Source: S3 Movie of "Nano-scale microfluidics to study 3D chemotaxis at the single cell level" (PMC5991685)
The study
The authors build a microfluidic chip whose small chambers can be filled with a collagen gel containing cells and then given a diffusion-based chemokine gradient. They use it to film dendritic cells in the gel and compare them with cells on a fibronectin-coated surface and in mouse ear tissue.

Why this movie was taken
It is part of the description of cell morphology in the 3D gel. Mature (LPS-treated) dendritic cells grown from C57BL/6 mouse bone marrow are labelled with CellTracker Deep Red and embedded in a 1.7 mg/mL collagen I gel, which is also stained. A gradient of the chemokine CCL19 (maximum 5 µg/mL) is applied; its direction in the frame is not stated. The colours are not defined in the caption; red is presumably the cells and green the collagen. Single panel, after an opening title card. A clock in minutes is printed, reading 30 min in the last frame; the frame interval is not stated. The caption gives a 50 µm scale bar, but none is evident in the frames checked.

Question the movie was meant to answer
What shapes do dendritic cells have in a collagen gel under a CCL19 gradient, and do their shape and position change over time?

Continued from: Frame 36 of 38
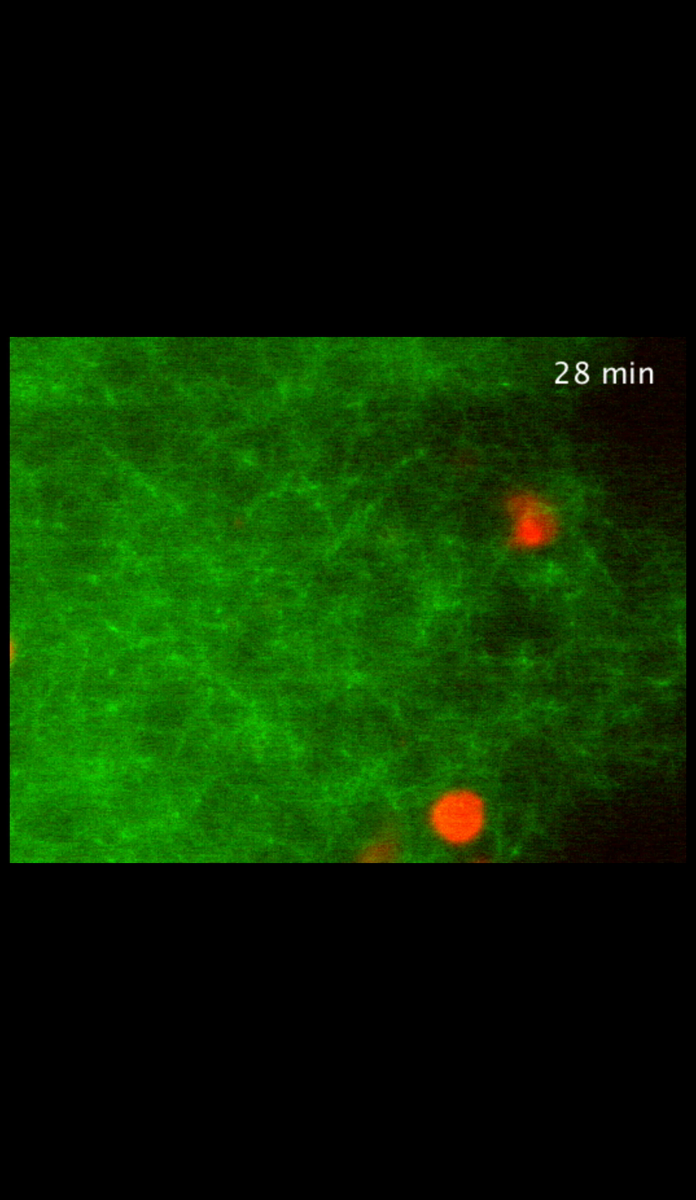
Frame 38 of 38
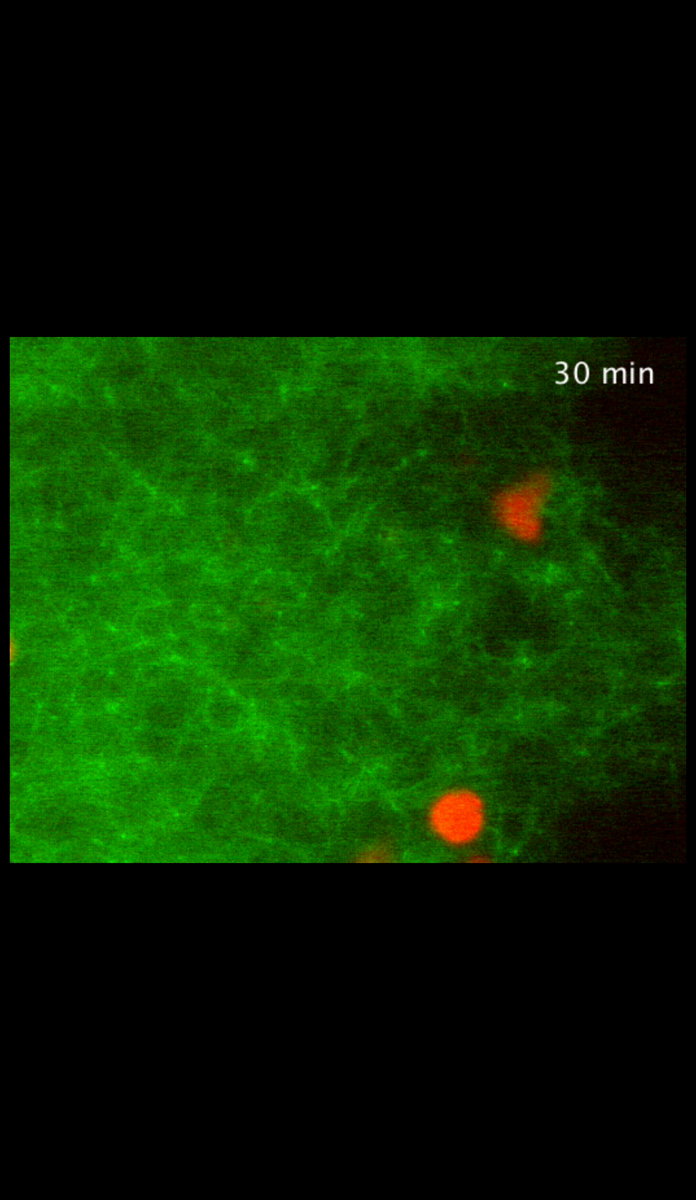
The former two-lobed dendritic cell now moves its bulk into the lobe it had extended, supporting the idea that the body follows a protrusion that has found room. At 29 min the compact bright rear narrows to a point while the front broadens into two corners. By 30 min most of the cell lies in the former lobe, with a short tail behind and a new dim arm on the other flank, so it curves around collagen signal. Myosin II contraction probably squeezes cytoplasm forward while actin opens another branch, though focus may contribute to the dimming. The body gains only about a quarter of a round-cell diameter, so it is still exploring more than travelling.

Over 30 minutes, the motile cells repeatedly branched, chose and retracted, changing shape and position without visibly clearing collagen. Despite its turns, this cell ends about three round-cell diameters from its start, on a net heading within about 35 degrees of both cells that left the field. The round cell never polarised and moved only with the slight creep of the gel, perhaps because it was unhealthy or unresponsive. Three similar net headings fit CCL19 guidance, but with so few cells and an unstated gradient direction, chemotaxis remains unproven here.

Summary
Mature dendritic cells cross this collagen gel by fitting their shape to the spaces they find. They extend branches, commit to one, and retract the rest. Actin probably drives the branches and myosin II the retraction, but neither was labelled. From 0 to 8 min, one cell stretched into a rod nearly three round-cell diameters long, leaving a side branch to retract. Its rear caught up by 11 min, and it forked around a fibre junction, was compact beyond it by 13 min, and left the field after averaging about half a diameter per minute. A second cell split into two lobes around collagen, settled into a dark gap by 8 to 11 min, and dragged a tail that came free at about 14 min. From 16 to 30 min it probed several routes beyond the gap, turning and advancing slowly, to a net three diameters in 30 min. A tapered cell left the field, while a bright round cell never polarised and a dim neighbour advanced and withdrew in place. The fibre junction and the gap persisted. The gap's near rim followed the second cell by only about 7% of a round-cell diameter, so the cells passed through with slight local strain and no visible clearing of the matrix at this resolution.

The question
The movie answers the shape and position question clearly for a few cells. Dendritic cells were round, compact, rod-like, forked, lobed or tailed, and single motile cells switched between these forms within minutes. The rod at 8 min (frame 16) is compact and further on at 13 min (frame 21). The second cell is two-lobed at 7 min (frame 15), tailed at 13 min (frame 21), hazy and compact at 23 min (frame 31) and bent around collagen at 30 min (frame 38), and its position changes throughout. The round cell barely changes. The answer is partial for the population, because few cells are seen in one focal plane. The three motile cells share net headings within about 35 degrees, which fits guidance, but chemotaxis toward CCL19 is not shown, since the gradient direction is unstated and there is no control without a gradient.

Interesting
1. The dark gap is a little larger than a cell and has a fibrous rim. Its outline is nearly the same before the second cell enters (0 min) and after it leaves (30 min), so this cell did not dig it. It may be a pore in the gel that guided the cell, or a space left by an earlier cell. Confidence that it is a void is good. Volume imaging before cell entry, with and without protease inhibitors, would test its origin.

2. The second cell's tail lingered at a bright collagen spot until about 13 min. The spot had crept slightly in the cell's direction and sprang back a little as the tail came free. This looks like a weak elastic pull through light adhesion or simple snagging. Confidence is moderate in the movement and low in its cause. Integrin blockade, or beads in the gel to measure pulling, could separate these.

3. The round cell stayed inert while others migrated nearby, and the second cell was several times slower than the rod-shaped one although the collagen signal around it was weaker, with uneven signal across the field a caution. Cell state, pore shape and time spent choosing between protrusions may all set speed. Confidence is high in the difference between cells, low in its causes. Viability and CCR7 staining, a nuclear label, and gels of several densities would help distinguish dead or unresponsive cells from cells limited by the nucleus.

